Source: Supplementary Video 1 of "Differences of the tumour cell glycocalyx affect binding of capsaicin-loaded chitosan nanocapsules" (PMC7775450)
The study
The authors compare the sugar coat (glycocalyx) of human cancer and benign cell lines. They test how the cells interact with positively charged nanocapsules, which have an oily core and a chitosan shell and can carry the cytotoxic, water-insoluble drug capsaicin.

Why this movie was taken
It is a representative live-cell recording of T24 human bladder cancer cells treated with capsaicin-loaded nanocapsules (250 µM capsaicin, 2.8 × 10^12 particles per mL). A companion movie shows benign urothelial cells (UROtsa) given the same dose. Single panel: grey is phase contrast, showing the cells; green is fluorescence, understood to be the lipophilic dye DiO loaded in the nanocapsules (the movie legend does not name the colour). The cells themselves are not described as labelled. One image every 5 min for 10 h, at 37 °C and 5% CO2; printed clock hh:mm:ss, with treatment at time 0. Scale bar 50 µm.

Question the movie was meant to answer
Over 10 h of exposure, where is the nanocapsule signal found, and does the appearance or behaviour of the cells change?

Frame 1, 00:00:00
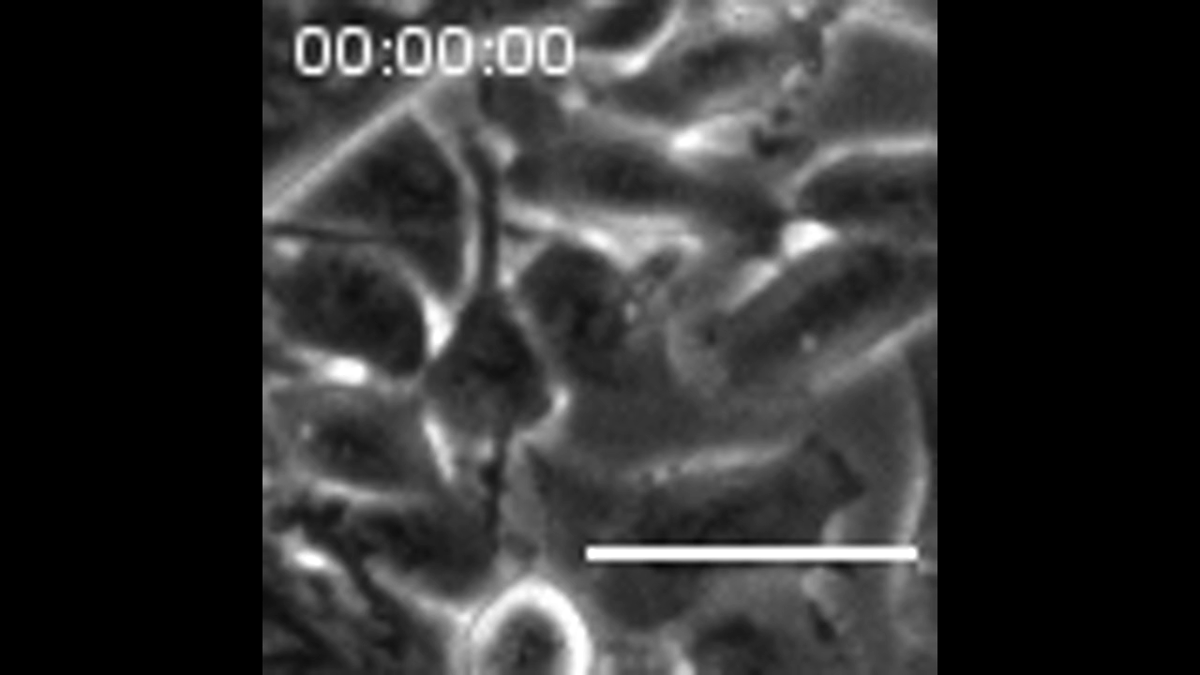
T24 cells, from a human bladder carcinoma, grow as adherent cells held flat by integrin contacts and actin tension, and their membranes carry a glycocalyx of glycoproteins and proteoglycans whose sialic acids and sulfated sugars make the surface negative. The nanocapsules' chitosan shell is positive, so electrostatic attraction should hold them at this coat. Cells could then internalise them by endocytosis, or the oily core could pass its cargo to the membrane. Capsaicin at high doses is known from other work to disturb mitochondria, calcium balance and membranes. The experiment asks whether capsules gather on or in these cells, and whether the cells then retract, round up or die.

At time 0 the culture looks healthy and well attached. Most cells are spread, polygonal or spindle-shaped, and packed nearly to confluence; some send thin, straight processes between neighbours, and bright phase edges mark where cell margins thicken or meet gaps. One cell at the lower edge is rounded with a strong halo, probably in mitosis or weakly attached; one frame cannot tell which. No DiO signal is visible on or between cells, so capsule binding has not yet reached a detectable level, and this frame serves as the baseline for shape and adhesion.

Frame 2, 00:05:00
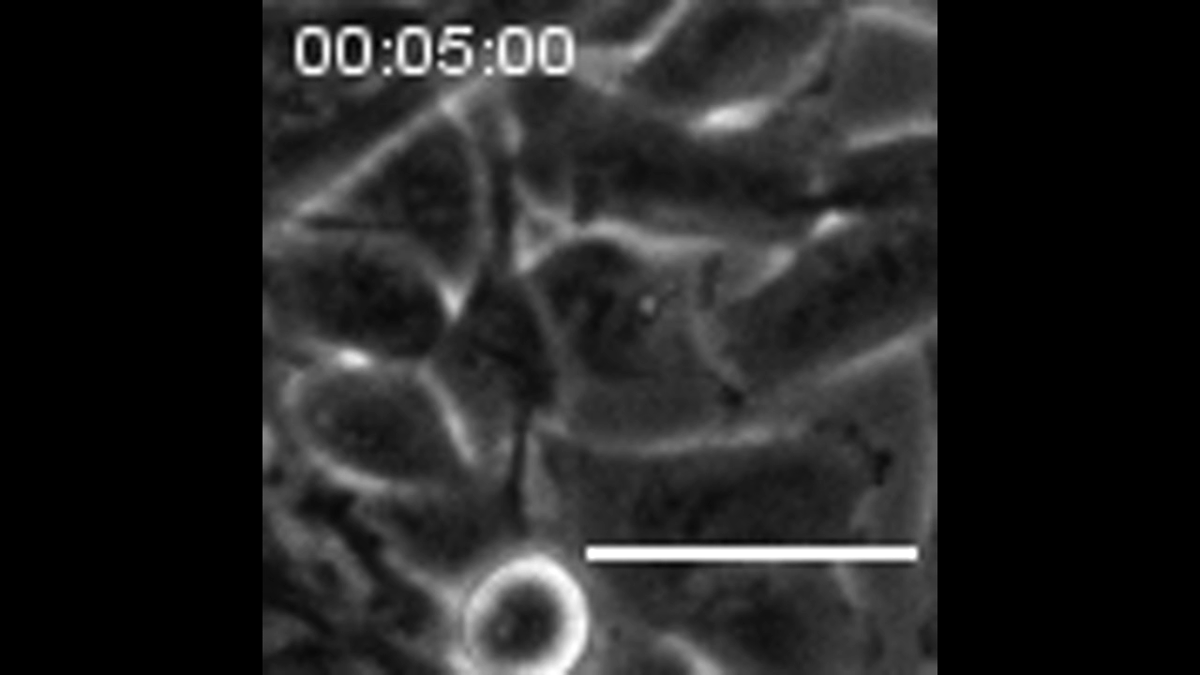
The T24 cells keep their adhesion and spread shape through the first five minutes, so capsule exposure has triggered no visible retraction, blebbing or detachment. Neighbours hold the same contacts, and the thin processes between them persist. The whole field has shifted together and the phase edges have dimmed, which points to stage and focus drift rather than migration or flattening. Small changes in the granules and dark margins of the central cells could be ordinary organelle traffic and edge ruffling, though refocusing could also explain them.

The rounded cell at the lower edge, now more fully in view, stays round with a smooth outline and no cleavage furrow, so mitosis and weak attachment both remain possible. DiO is still undetectable. Electrostatic binding to the glycocalyx can begin within minutes, but any capsules held there are probably too few or too dispersed to register yet.

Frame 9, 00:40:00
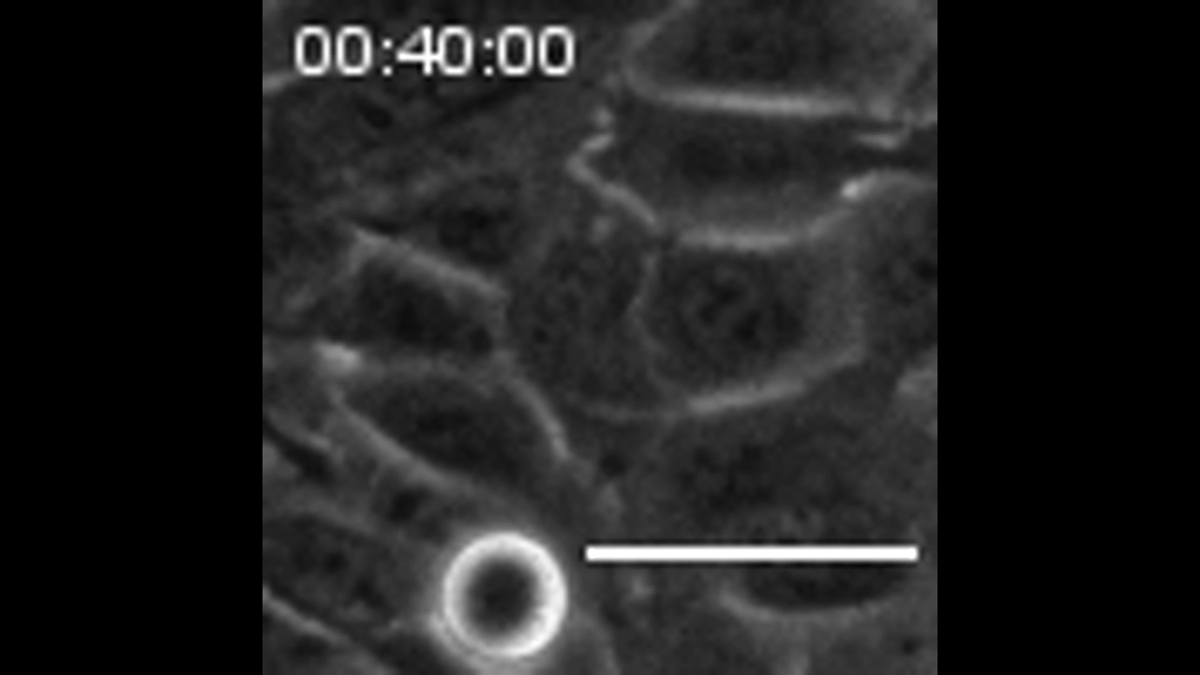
The T24 cells are remodelling their edges and contacts and settling into a more continuous sheet, the opposite of an early retraction response. The dark seam between the two central cells shortens from about 15 to 20 minutes and is gone by 35 to 40, leaving a thin shared border. Similar crevices to their right also close. Actin-driven lamellipodia probably spread into gaps or under neighbours, although the seams could instead be thin processes being withdrawn; either way, my earlier statement that the processes persist no longer holds. The central cell's nuclear region becomes easier to see, consistent with flattening, though focus could contribute. The oval cell near the rounded one lengthens into a spindle, so cell shape remains dynamic under exposure.

The rounded cell shows no furrow or blebs after 40 minutes, so prolonged mitosis and weak attachment both remain possible. DiO is still undetectable, and no cells show overt injury; the shape changes alone cannot be attributed to capsaicin.

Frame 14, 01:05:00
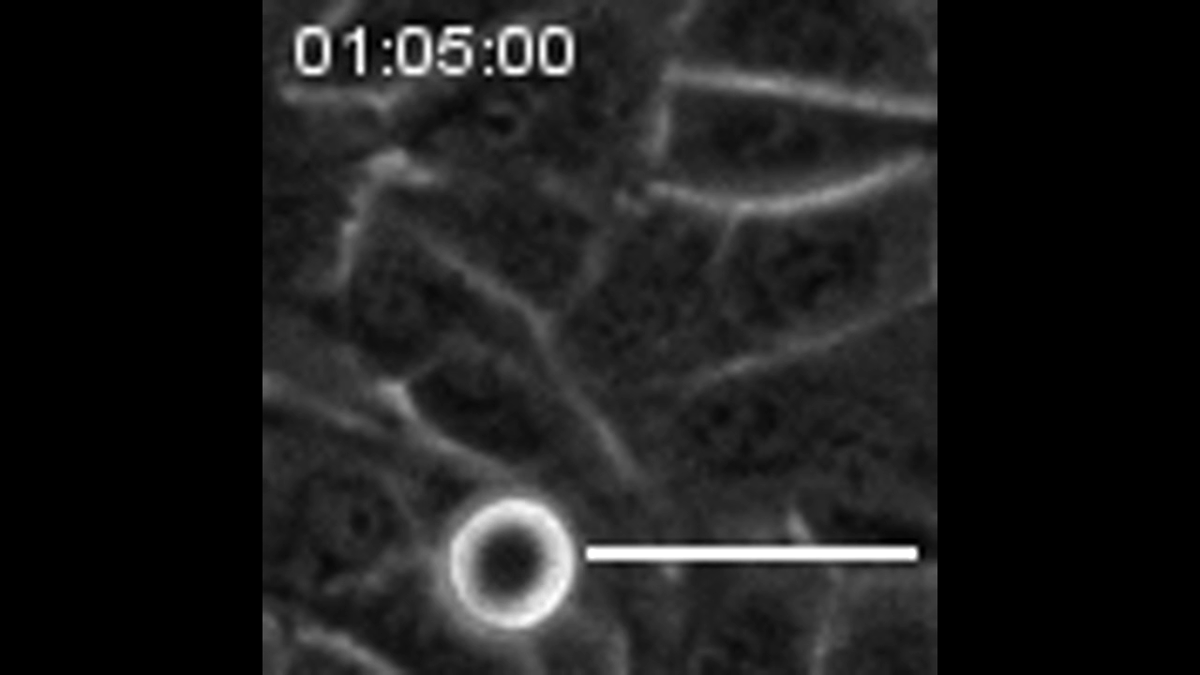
The T24 cells are still pulling and pushing on one another as a living sheet, with no sign of collapse after an hour of exposure. The kinked edge of the upper cell straightens by about 50 to 55 minutes, and the border between the left and central cells lengthens into a nearly straight line, as expected when actomyosin tension and spreading rebalance across shared contacts. From 55 minutes, the cell on the left develops an irregular, bright upper margin, probably a ruffling lamellipodium, while its body becomes less dark, consistent with flattening. Its spindle-shaped neighbour shortens at its left end, where a bright tip moves toward the cell body; this could be tail retraction or the neighbour advancing over it.

The rounded cell has kept a smooth, sharply haloed outline for over an hour, without a furrow or blebs. A cell held before anaphase by its spindle checkpoint would look like this, and so could a poorly attached one, so duration alone does not decide. DiO is still undetectable, so these movements cannot be linked to capsule uptake.

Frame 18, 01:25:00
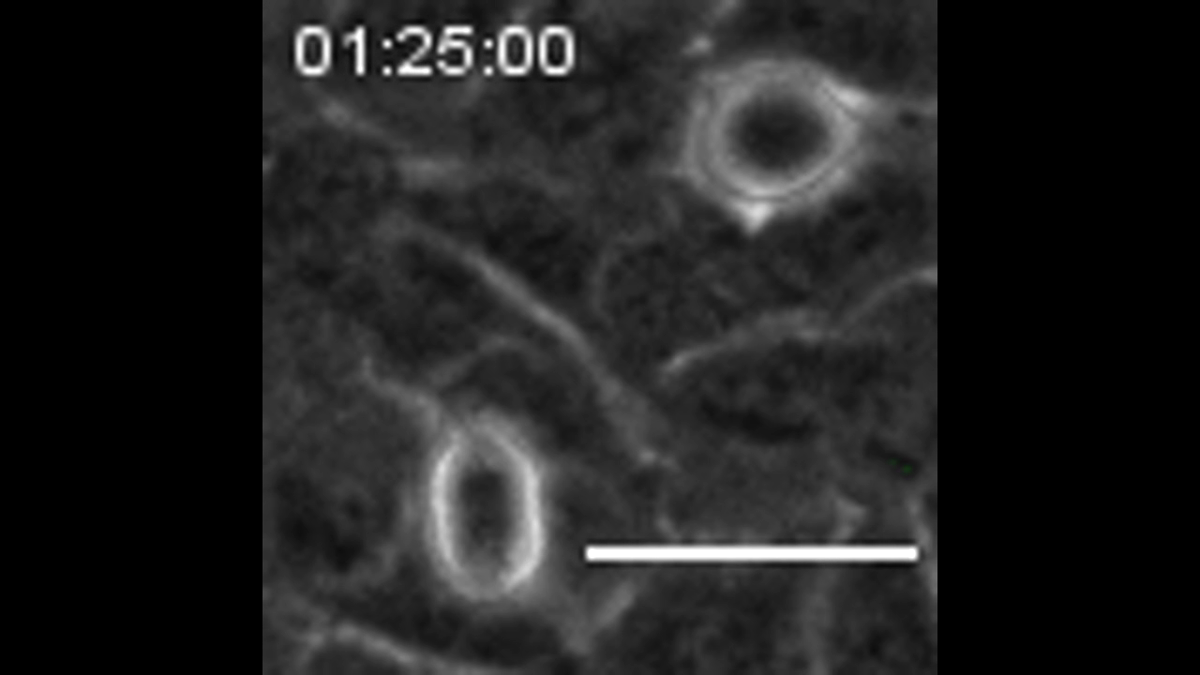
The rounded T24 cell is probably entering anaphase, while a flat neighbour in the upper part of the sheet rounds up. The first cell is nearly circular until 01:20, then becomes a clear oval by 01:25, longer and narrower with a dimmer halo at its ends. Spindle and cortical elongation before cytokinesis fits this best, though no furrow or chromosomes are visible and re-spreading remains possible.

The neighbour begins to pull in one edge by 01:20, then rounds within five minutes, leaving bright points where adhesions or retraction fibres probably still hold it. Mitotic rounding, driven by cortical tension and swelling, is plausible; capsaicin-induced retraction is the alternative. Its smooth outline shows no blebs.

The ruffled margin on the left has largely faded as a gap there closed. A faint DiO speck appears at a dark cell margin, perhaps the first capsule cluster, but one frame cannot establish binding or uptake.

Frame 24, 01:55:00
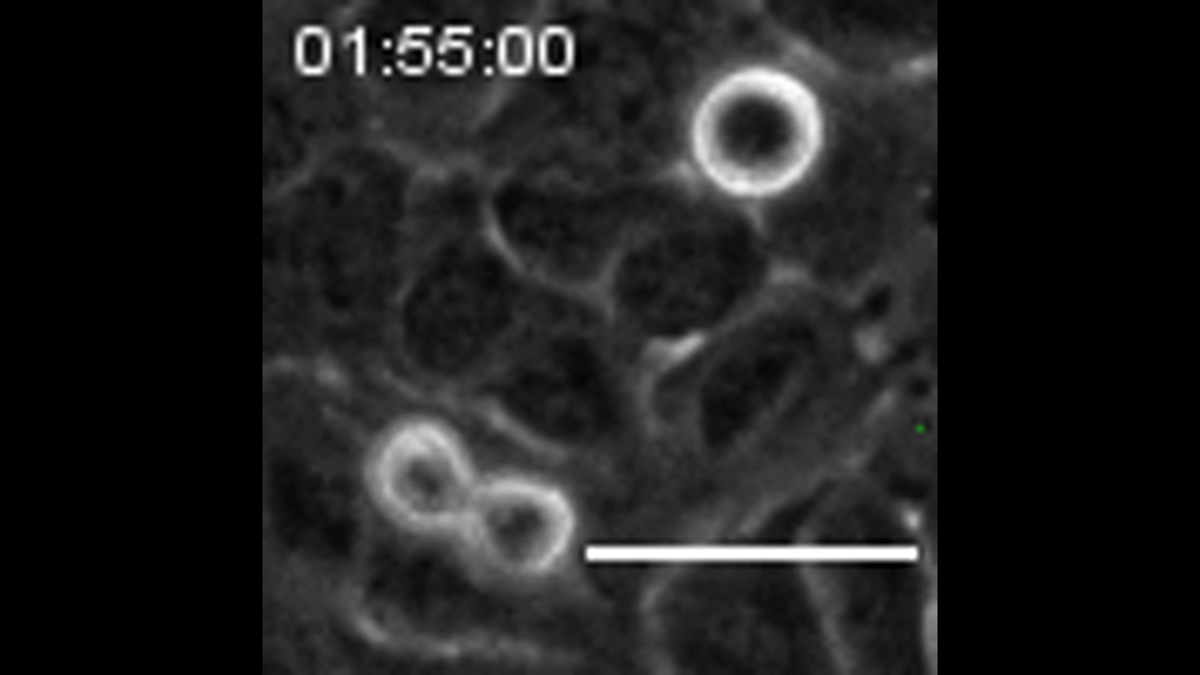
The rounded T24 cell completes anaphase and cleaves, confirming division: by 01:30 a deep waist separates two daughters, so the actomyosin ring ingressed within about five minutes. The daughters then move apart and swing around each other; at 01:45 one is briefly misshapen with a hooked edge, probably cortical activity left from cytokinesis. A thin link visible at 01:50 is probably an intercellular bridge around midbody microtubules, and by 01:55 they press together again, still round. Abscission cannot be judged. This cell stayed round for at least 80 minutes, yet passed its spindle checkpoint under exposure; it was already round at treatment, so the capsules need not explain the delay.

The upper cell loses most of its bright attachment points and becomes a smooth, brighter sphere. Mitotic rounding now looks likelier, as no blebs appear, but it has not divided, so detachment remains possible. Around 01:40 the sheet's long straight border gives way to curved ones as neighbours rearrange, perhaps partly in response to forces from the dividing pair.

DiO now marks one or two puncta near the right-hand cells, strong at 01:30, faint at 01:45 to 01:50 and brighter again by 01:55, but present in every frame. A capsule cluster moving in and out of focus is plausible; whether it is surface-bound or internalised is unresolved.

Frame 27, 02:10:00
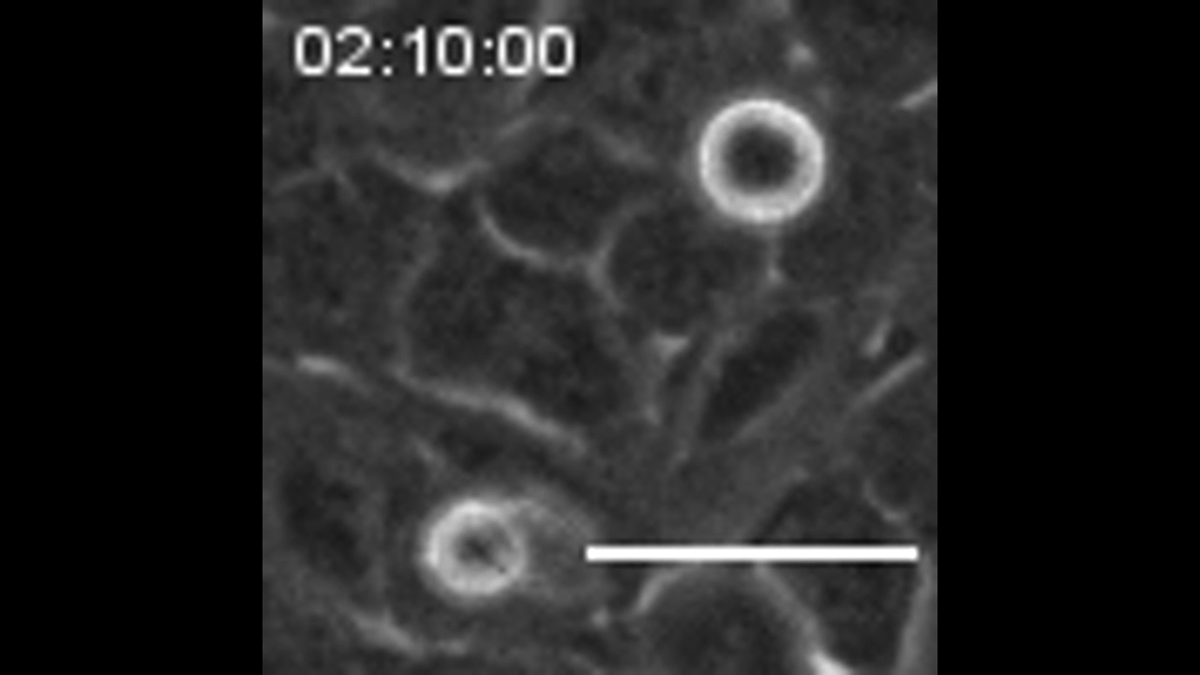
The two daughter T24 cells are leaving mitosis at different speeds: one is re-attaching and flattening while its sister stays round. They press closely together at 02:00. By 02:05 the daughter on the right dims inside a broad, faint skirt, probably spreading lamella, and by 02:10 its halo is almost gone, leaving a low, wide outline partly overlapped by the bright sister. As Cdk1 activity falls at mitotic exit, cortical tension normally relaxes, integrin adhesions rebuild and actin pushes the margin outward. The lag in the sister may reflect crowding or perching on its partner. This re-spreading suggests that exposure has not yet blocked adhesion in this cell.

The upper cell remains a smooth sphere without a furrow or blebs after about 45 minutes, so a prolonged mitosis or detachment both remain possible. Neighbours keep remodelling: a margin above the central cells arches, and the border near the daughters sharpens. The DiO punctum is not seen after 01:55, but it had drifted to within about 3 µm of the edge of the view, so it may have left with its cell; its loss says nothing firm about capsule retention.

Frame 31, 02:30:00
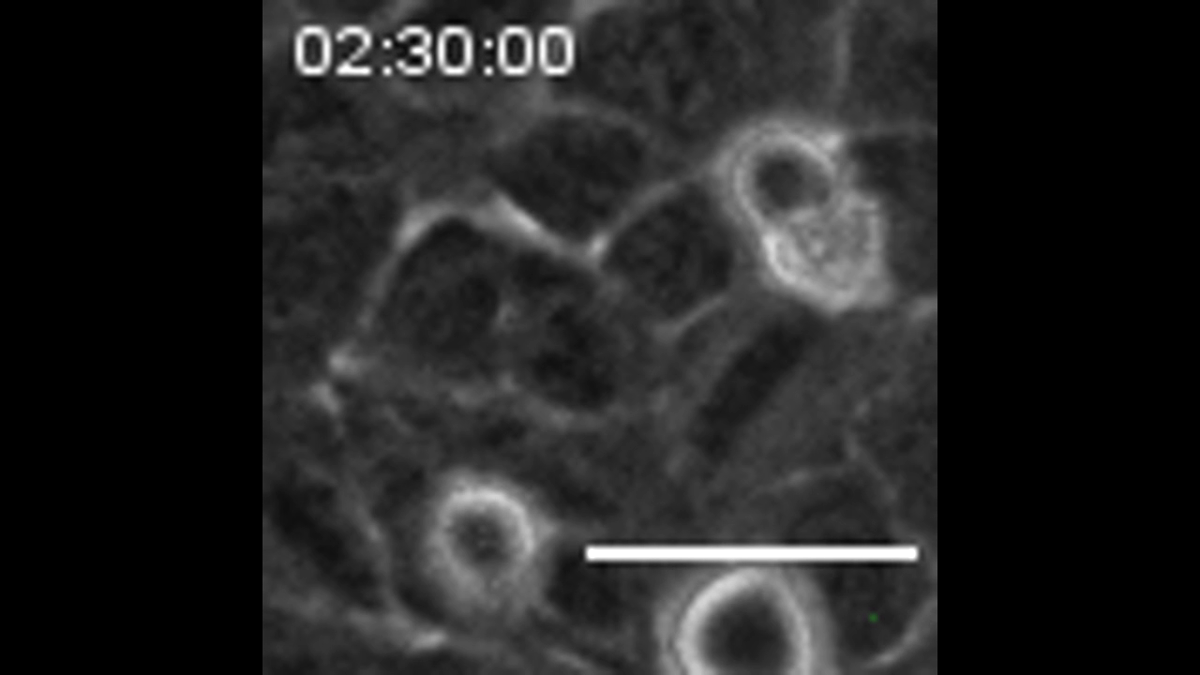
The upper rounded T24 cell divides, ruling out the detachment I had kept open. It becomes oval and uneven at 02:15, and by 02:20 two daughters meet at a bright cleft, consistent with actomyosin ring closure within about five minutes. It took roughly 50 minutes from rounding to elongation, so this cell too satisfied its spindle checkpoint under exposure. By 02:30 one daughter has a granular, angular outline, probably re-adhering with a ruffling edge, while its sister stays round. The earlier division shows the same asymmetry: its remaining round daughter is still not flat.

At the lower edge, another spread cell rounds abruptly between 02:20 and 02:25. Mitotic entry is plausible given two completed divisions, but toxic retraction cannot yet be excluded. Borders around the central cells thicken and brighten, probably as neighbours pull on shared contacts or their margins lift. A dim DiO punctum next to the newly rounded cell can be followed in every frame from 02:15 to 02:30, shifting only about 1 µm. That is the behaviour of capsules held by a cell rather than drifting in the medium, though surface and interior look the same here.

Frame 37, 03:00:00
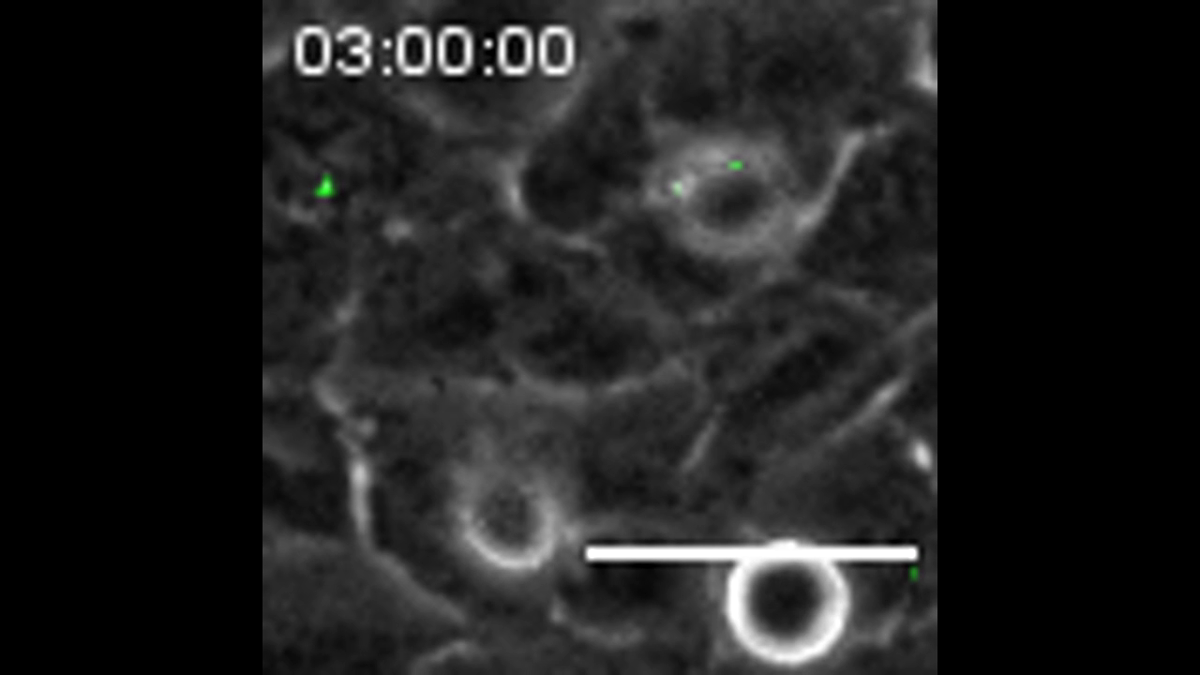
The T24 daughters are returning to the sheet as DiO becomes more persistent. In the upper pair, the separate outlines merge by 02:35 into a compact, bright, granular body, so one sister probably flattened or slipped beneath the other; I cannot follow both. The visible rounded daughter smooths by 02:50, then dims and broadens by 03:00, as expected when cortical tension relaxes and integrin adhesions rebuild. The lagging sister of the first division also begins to lose its halo at 03:00, some 90 minutes after cleavage. The round cell at the lower edge becomes a smooth sphere without blebs; after about 35 minutes, mitosis still fits.

DiO now marks a cluster on the left-hand cell from 02:40 onward, though it may have entered from outside the field. Puncta also appear at the upper daughter's rim from 02:50. Capsule clusters retained by the glycocalyx or taken up by endocytosis could both explain this; phase contrast cannot separate surface from interior. DiO-associated cells show no overt injury.

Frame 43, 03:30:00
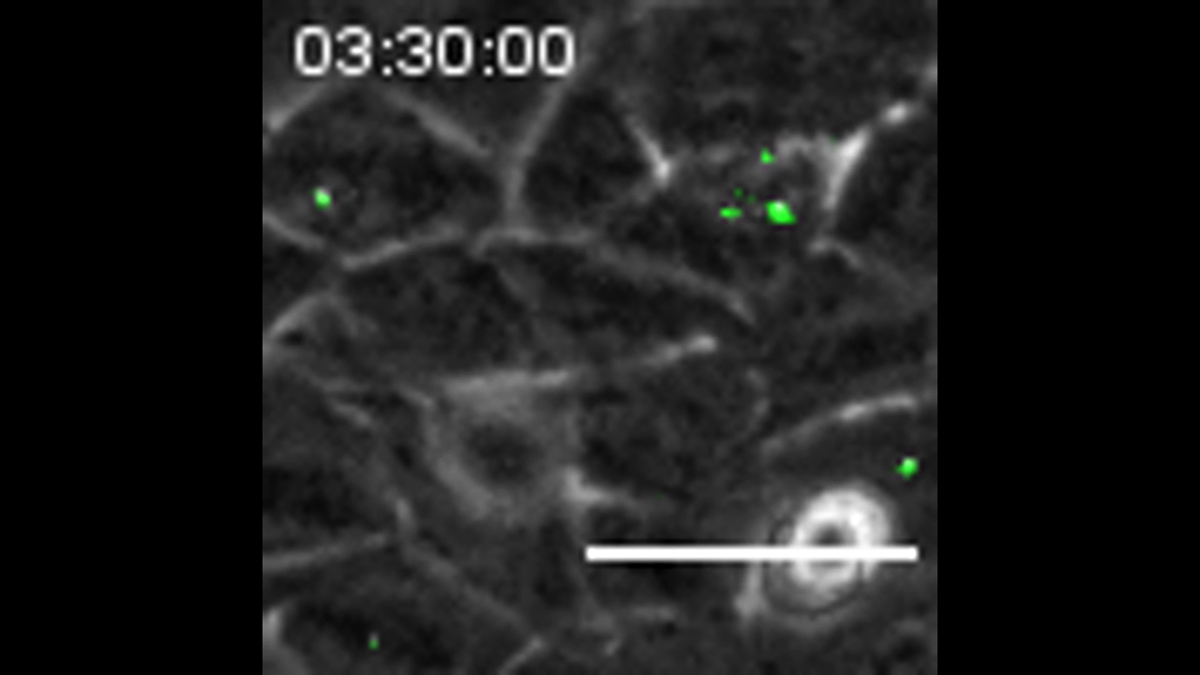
The T24 cells keep dividing while DiO builds up within the outlines of some of them. The round cell at the lower edge cleaves between 03:00 and 03:05, about 40 minutes after rounding, making mitosis the clear explanation over toxic retraction. Its daughters separate briefly, then one rides over the other; by 03:30 it remains round above a flatter, dimmer partner, again re-spreading unequally.

The upper daughter flattens into an angular cell as its DiO puncta, first near the rim, become a larger central cluster from 03:15 onward. Endocytosis followed by vesicle transport and clustering is plausible, but capsules gathering on the upper surface would look the same. The left-hand cell retains its spot in every frame, favouring stable retention. A punctum at the newer daughter's rim at 03:25 is clear of it by 03:30, so it probably belongs to a neighbour.

The first division's lagging sister is finally broadening and losing its halo. Borders across the sheet sharpen, from margin remodelling or refocusing, without blebbing or overt death.

